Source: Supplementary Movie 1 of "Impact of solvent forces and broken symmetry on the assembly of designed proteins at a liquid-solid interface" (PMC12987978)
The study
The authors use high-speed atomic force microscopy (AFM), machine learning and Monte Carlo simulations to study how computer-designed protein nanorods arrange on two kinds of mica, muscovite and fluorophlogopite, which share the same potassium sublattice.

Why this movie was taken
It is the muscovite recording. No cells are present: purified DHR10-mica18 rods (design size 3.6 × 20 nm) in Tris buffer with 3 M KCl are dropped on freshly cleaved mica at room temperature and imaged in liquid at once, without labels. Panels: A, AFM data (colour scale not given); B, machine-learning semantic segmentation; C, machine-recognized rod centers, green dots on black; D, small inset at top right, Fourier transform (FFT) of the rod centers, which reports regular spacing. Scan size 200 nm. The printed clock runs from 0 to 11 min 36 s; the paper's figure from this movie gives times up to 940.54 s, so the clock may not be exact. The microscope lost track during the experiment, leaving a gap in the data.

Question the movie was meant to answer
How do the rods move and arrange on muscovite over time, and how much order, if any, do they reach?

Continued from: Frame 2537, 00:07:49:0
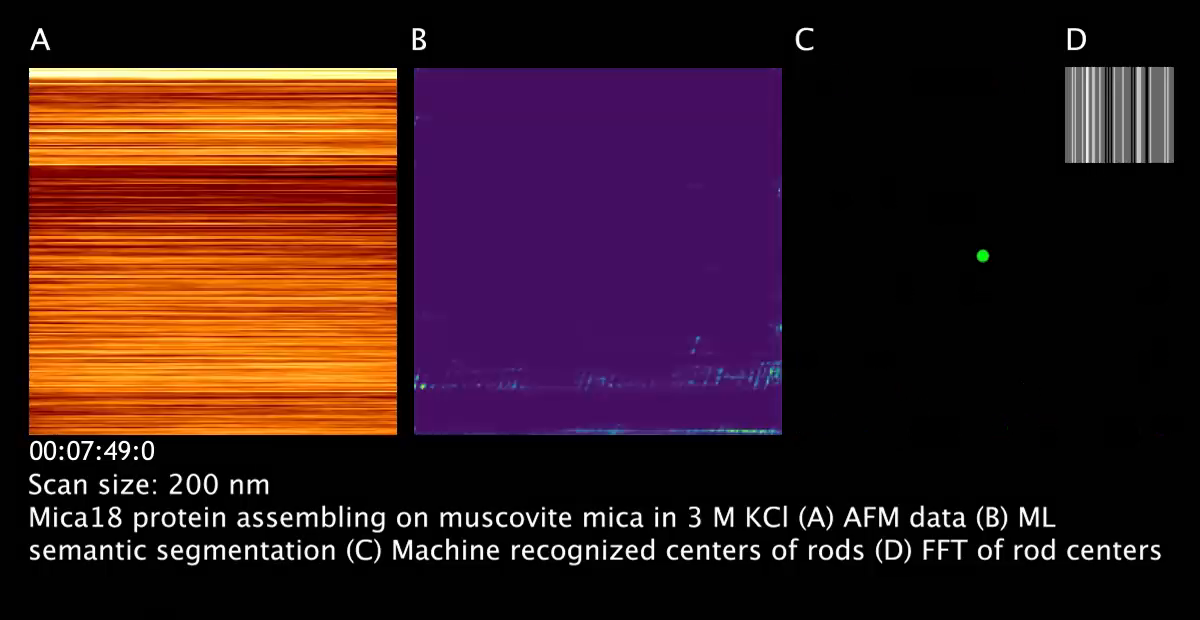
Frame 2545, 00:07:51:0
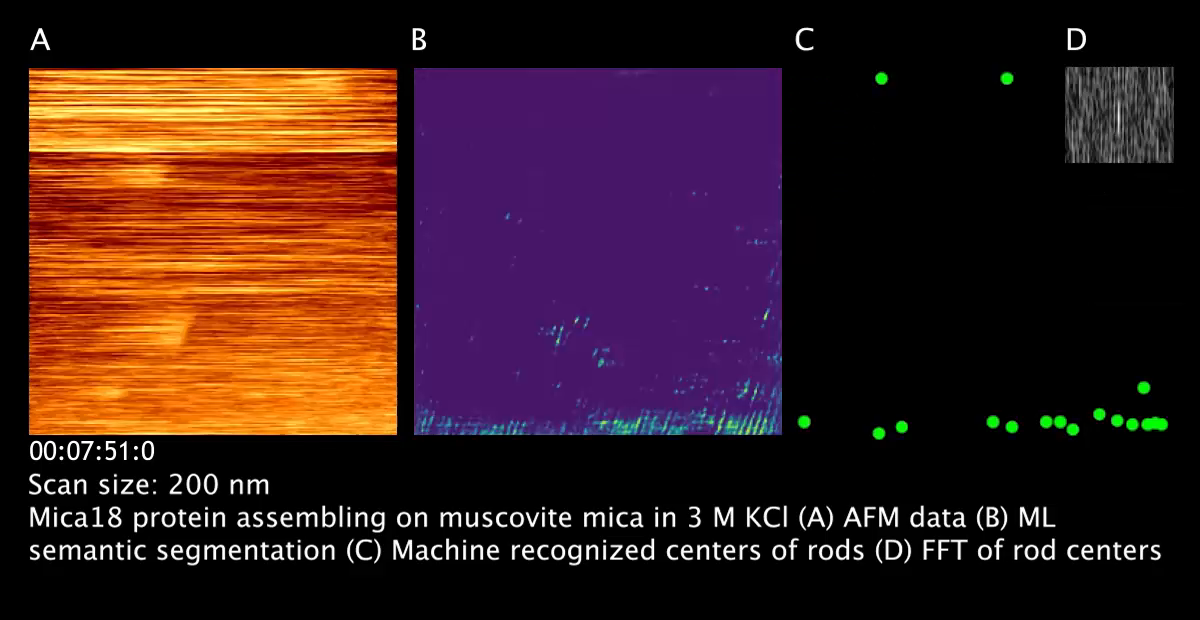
The tip is beginning to feel protein on the muscovite again, although the rod layer itself remains unresolved. Three tall patches now interrupt the scan-line bands. The clearest has a sharp edge about 20 nm long, roughly one rod length, leaning close to the layer's earlier tilt, so it is probably a rod or small bundle sitting above the first layer. Its smeared opposite side suggests the tip is still landing slowly behind tall objects. All three patches lie, within the smear, where tall features sat before the gap, the clearest at the site of the long-lived rod. The tip has probably returned to the same patch of mica, with at least the overlying protein still in place.

Along the lower edge, the network marks slanted rods with the former tilt, and some centers there lie about 4 nm apart, near one rod width. That hints at surviving side-by-side packing, but the AFM shows no convincing stripes or seams beneath, and the network drew similar marks from noise last time. The few centers and streaked FFT therefore don't show restored layering. The rise in centers is returning contact, not new adsorption.

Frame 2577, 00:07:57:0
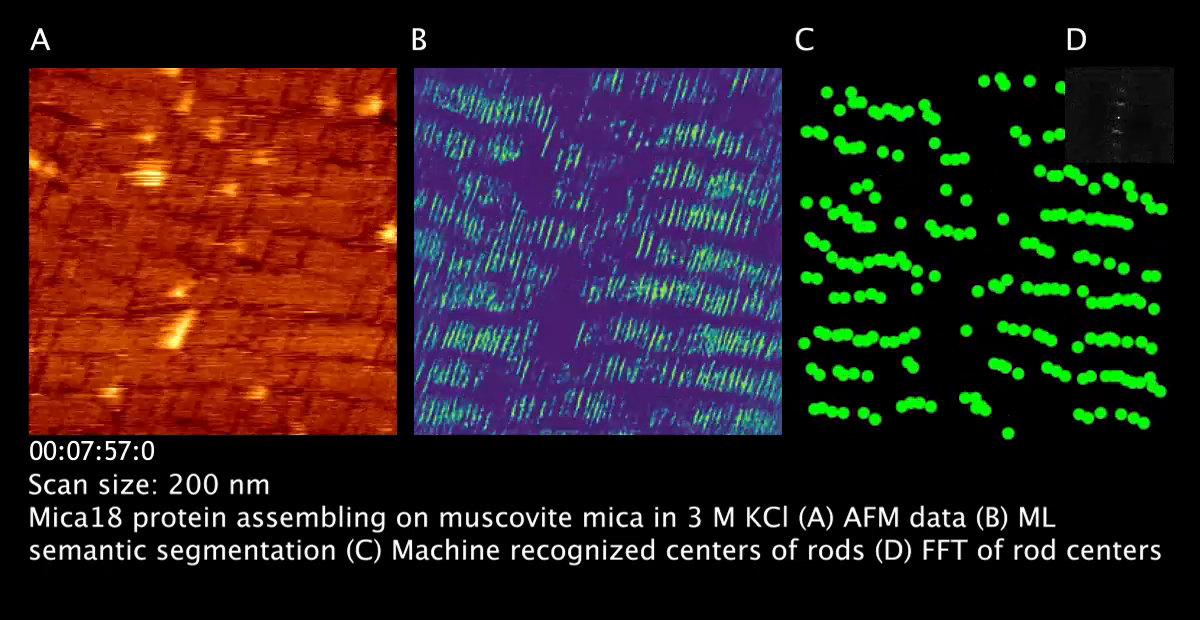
The rod layer comes back into view with its smectic-like order intact, so it outlasted the tracking loss. Firm, tall features sharpen first. Rows then appear along both flanks and fill inward until well over 150 centers lie in rows about 21 nm apart, with the former tilt. The AFM also regains seams between blocks, and the FFT spots return, still smeared. The seams and tall features lie within about 1 nm of where they were before the gap, and the block pattern has changed no more than it did over similar intervals of unbroken imaging. This is therefore the same patch and essentially the same arrangement of blocks, seen again as the tip recovered contact over several scans. Reassembly would not be expected to redraw the same seams.

The slanted edge noted at 7:51 resolves into the tall rod-like feature about 20 nm long, parallel to the layer, with smaller neighbours beside it and toward the lower left.

Rows still break along the central strip, where several tall features sit. Some probably mask rods below, but AFM seams continue there, so a defect between neighbouring row blocks is also possible.

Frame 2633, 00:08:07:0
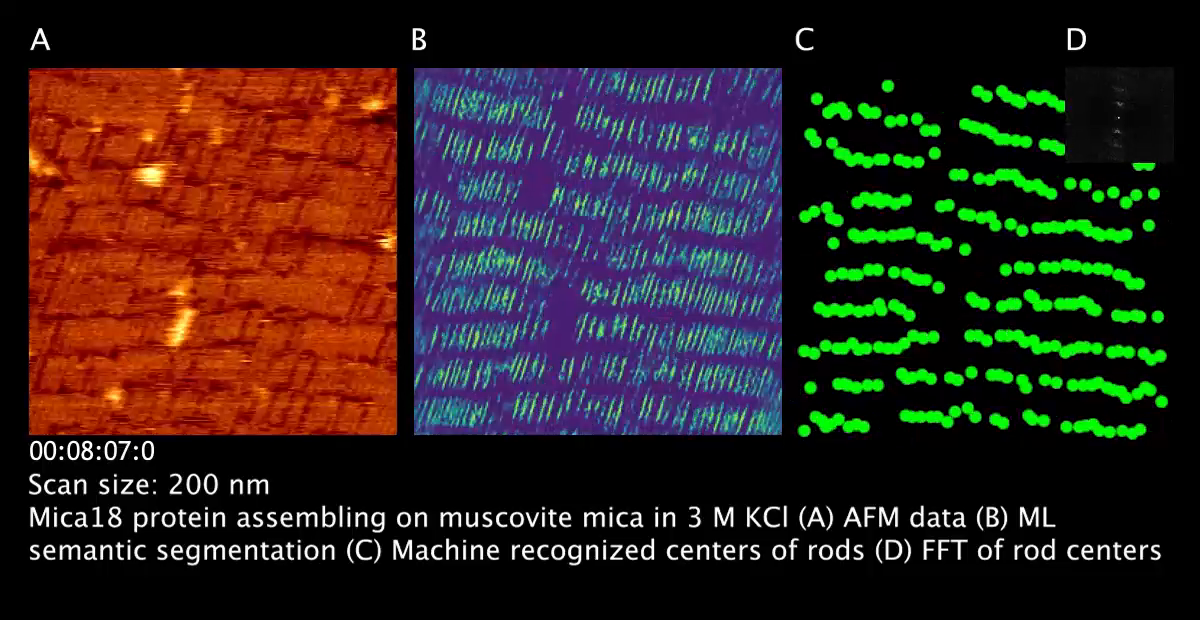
The rods on muscovite are settling back into well-registered smectic-like layers, at least in part. Recovery is uneven: lower rows lengthen by 8:01, then the middle loses many centers at 8:02, when AFM contrast weakens, so that dip is probably partly failed recognition. By 8:06-8:07 well over two hundred centers lie in smoother rows at the same roughly 21 nm spacing and tilt. This gain holds for two successive scans, and the AFM independently shows crisper seams between blocks. Small lengthwise slips probably realign neighbours, with sharper imaging helping.

Several small tall features fade, consistent with loosely held protein leaving or moving, while the rod-like one stays. Yet the central strip remains interrupted well beyond that rod, and in the upper half rows step partly out of register across it. That favours a lasting boundary between row blocks over masking alone; near the lower edge, rows nearly join across it. The FFT spots stay smeared, so the order is still not crystalline.

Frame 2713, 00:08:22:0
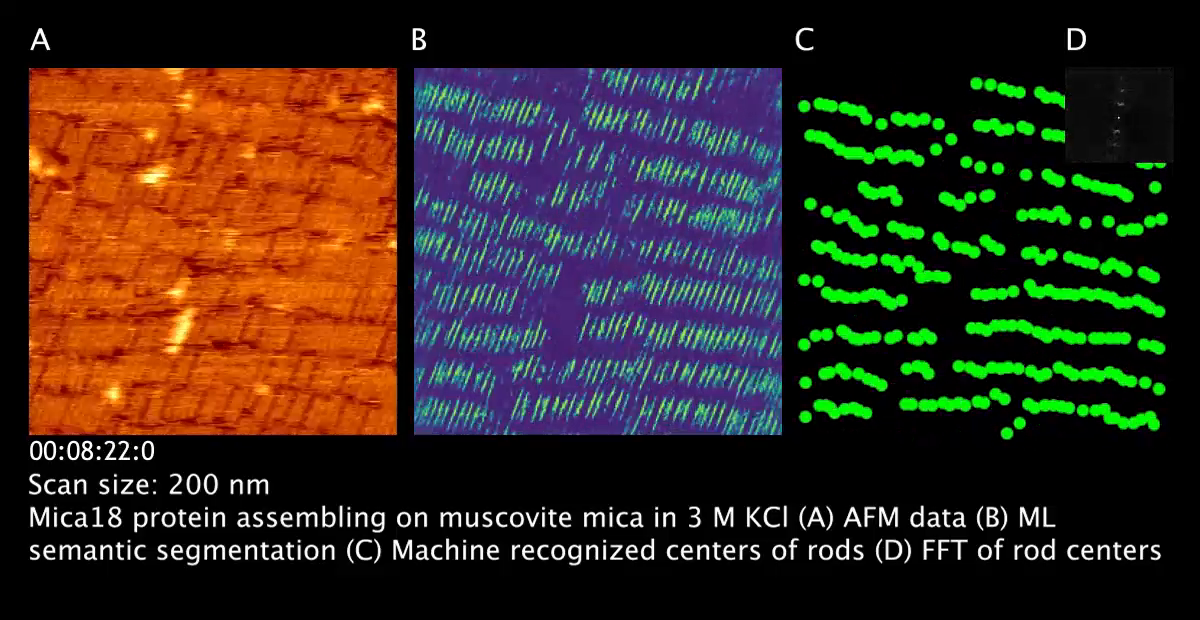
The rod layer holds its smectic-like order, and most of what changes is how well it is seen. The smooth rows at 8:06-8:07 look fragmented by 8:10, but AFM contrast darkens at that moment while blocks and seams stay where they were, so much of the loss of centers is probably failed recognition, not rods leaving. By 8:22 the count and row registry match those at 8:07.

Recovery is uneven across the central strip. To its right, long rows are back by 8:15 and largely persist apart from another dark scan at 8:16, whereas lower-left rows stay short and scattered until 8:20 and lengthen only at 8:22. Such local differences could reflect blocks slipping lengthwise independently, but the stable seams mean recognition contributes.

The strip remains interrupted, but by 8:22 many lower rows face each other across it with only small steps. This suggests a partly healed or partly hidden boundary rather than two unrelated blocks. The tall rod-like feature stays fixed over it, while small tall features in the upper half appear and fade, consistent with looser binding. Smeared FFT spots still argue against crystalline order.

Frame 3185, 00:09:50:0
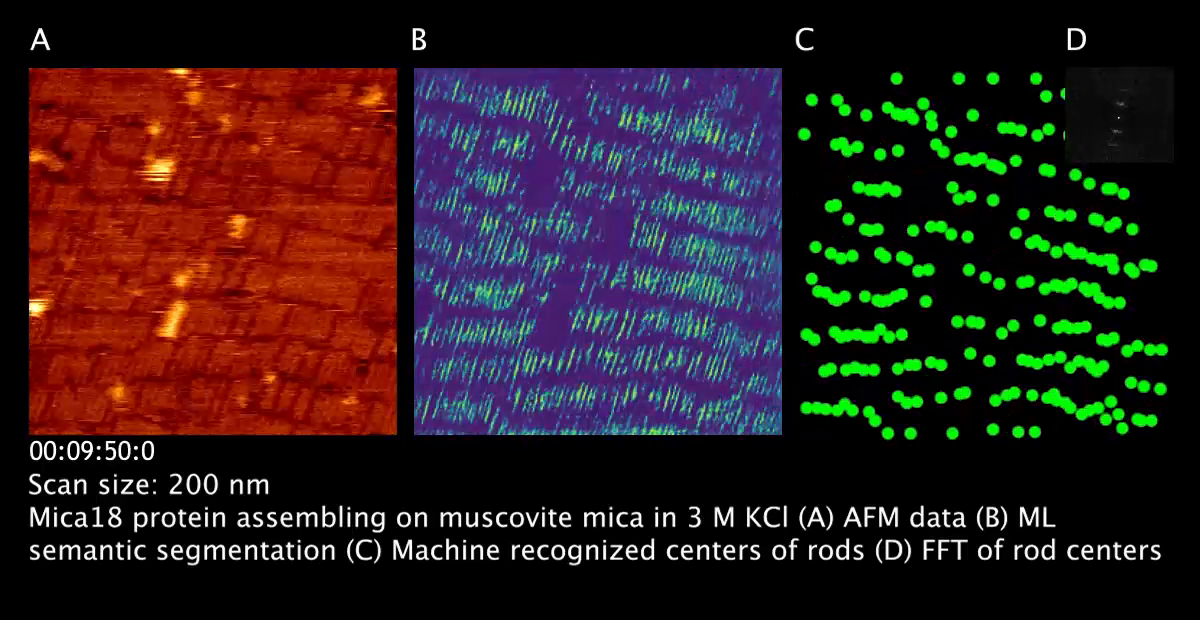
The rod layer on muscovite is slowly gaining order and losing mobility. The roughly 21 nm layering and shared tilt survive another minute and a half, and beneath scan-to-scan swings the rows come into better register, with AFM seams showing a stronger layer period than at 8:22. The pattern of rows and seams also now changes much less over about 40 s than it did around 6:00. Blocks probably anneal as small slips bring them into line and crowding then locks them, though clearer imaging may add to the effect.

Centers thin out in the middle at 8:37, recover into long rows by 9:06 and thin again at 9:50. Both losses coincide with darker AFM contrast while blocks and seams remain, so they probably reflect failed recognition more than rods leaving. At 9:20 and 9:36 the AFM shows sharp seams around small offset blocks, which fits groups of side-by-side rods that shift lengthwise together. Lower rows repeatedly come close to joining across the central strip, while upper ones stay stepped, so any boundary seems strongest there.

By 9:50 several of the strip's segmentation gaps sit directly under tall features, including one that has become more prominent, so masking explains more of the strip than I allowed. The long tall rod stays fixed, and FFT spots remain smeared, consistent with bent, slipped layers rather than a crystal.

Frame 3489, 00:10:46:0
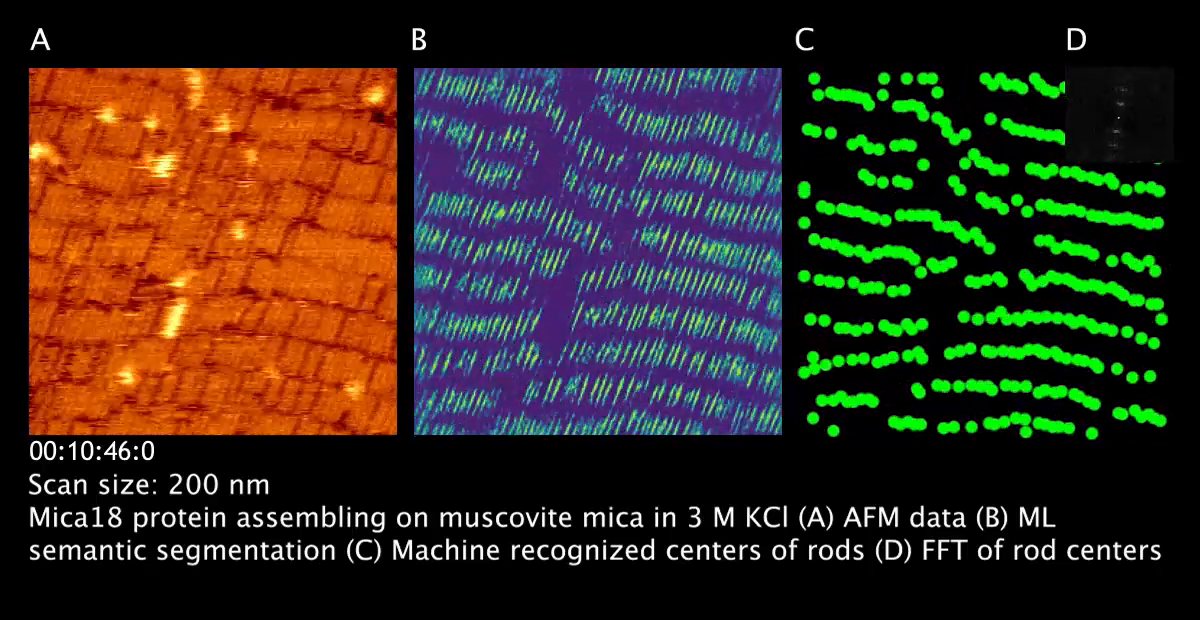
The rods on muscovite are keeping well-registered smectic-like layers in which most blocks now barely move. Long rows return by 9:59, and those right of the central strip mostly persist to 10:46 at the same roughly 21 nm spacing and tilt. Over about 40 s most of the seam pattern stays in place, shifting by only a few nanometres at most, with the largest changes toward the left side. The dip at 10:37 again coincides with darker AFM contrast, so rods probably did not leave. Upper-left rows remain shorter, bent and stepped.

By 10:46 the AFM also resolves narrow dark grooves along the rod axis, dividing layers into side-by-side blocks. These could be missing rods or mismatched block edges, probably leaving room for lengthwise slip.

From about 10:13 to 10:19 a second tall, rod-shaped feature lies parallel to the fixed one and just below it, in the same spot for several successive scans, then is gone. This is probably a second-layer rod binding for several seconds, aligned by its neighbours, then leaving or sliding off. The FFT spots remain smeared, so better-resolved blocks have not become a crystal.

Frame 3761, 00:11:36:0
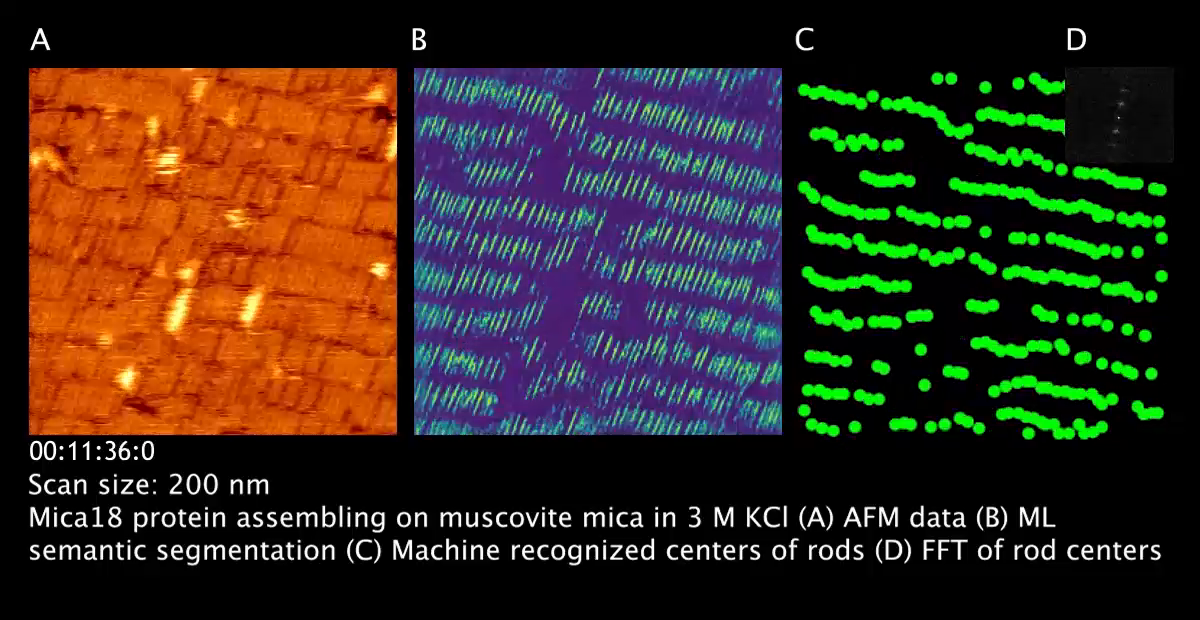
The rods on muscovite finish the recording in the best-registered smectic-like layer so far, one that has nearly stopped rearranging but can still lose or shift individual rods. A narrow slot, about one rod long and one or two rods wide, opens inside a layer right of the central strip at about 11:28. It is absent about a second before and again about a second after, so it closes within roughly one scan. It probably marks rods leaving and being replaced, or neighbours sliding in, the most direct sign yet of mobility at that scale. Around it nearly all seams keep their places.

By 10:55 a second tall rod-like feature has appeared about 40 nm to the right of the fixed one, parallel to it, and it stays for every later scan. Second-layer rods can therefore hold for at least 40 s, longer than the visit at 10:13-10:19 suggested. Segmentation gaps lie under both, again fitting masking.

Rows remain about 21 nm apart with one tilt, yet bent and stepped, and the FFT spots stay smeared. By the end, muscovite has supported strong alignment and layering within this 200 nm scan, but no convincing two-dimensional crystal.

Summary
DHR10-mica18 rods adsorb from 3 M KCl onto muscovite. Earlier work on such designs showed that carboxylate arrays matched to mica direct protein assembly on it (PMC10721895), and K⁺ probably bridges protein to mineral. At 0:00 the AFM shows a nearly featureless surface with a few clumps. Direction comes first: within about a minute the AFM itself shows stripes about 5 nm apart with one lean, while positions still change from scan to scan, roughly every 1.3 s on the clock. By about 3:05 aligned rods crowd the surface in short rows without regular layering. Layers about 21 nm apart, near one rod length, emerge between 3:58 and 4:07 and span most of the scan by 5:17. Around 5:20-6:10 blocks still reshuffle within about half a minute; afterwards registry improves and motion slows until the end. Many brief losses of centers are failed recognition in dim scans. Tracking fails around 7:47-7:51, and by 7:57 the same blocks and seams return in the same places. At 11:36 rows remain layered, bent and stepped, with two tall, rod-like features probably lying on top.

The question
The movie answers partly. Rods go from one shared direction, to crowded but unlayered rows, to smectic-like layers (4:07, 5:17) whose registry keeps rising through 8:07 to 11:36. Centers and AFM seams agree on this, and the gain is not explained by rod counts or contrast. FFT spots stay smeared, while rows bend and slip out of register, so I see no convincing two-dimensional crystal. The study's fluorophlogopite movie, by contrast, shows groups in several directions and no comparable layering. How rods move is less clear: a slot near 11:28 opens and closes within about one scan, which shows local mobility but cannot separate sliding from exchange. Early adsorption is poorly resolved, 7:48 carries no packing information, the clock makes rates uncertain, and one 200 nm scan cannot establish long-range order.

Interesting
First, tall rod-like features lie parallel to the layer; one persists from about 5:00 to 11:36 and another from 10:55, while a third stays only about 10:13-10:19. They could be second-layer rods aligned by those below. Moderately sure. Height profiles and mixing in labelled or length-variant rods could test this.

Second, the central strip where rows break persists beneath several tall features. Protein may bind preferentially at a boundary between row blocks, or simply hide ordered rods. Unsure. Removing tall features gently with the tip, then rescanning, would distinguish these; repeats on other areas would show whether tall features favour boundaries.

Third, the layer orders and slows together: seams that reshuffled within about half a minute near 5:30 mostly stay put after 8:15. Slow annealing, further adsorption that jams the layer, or rods pinned from above could each do this, and a sharpening tip could exaggerate it. Sure of the trend, unsure of the cause. Rinsing away free protein, varying its concentration, and rescanning an area left unscanned would separate these.

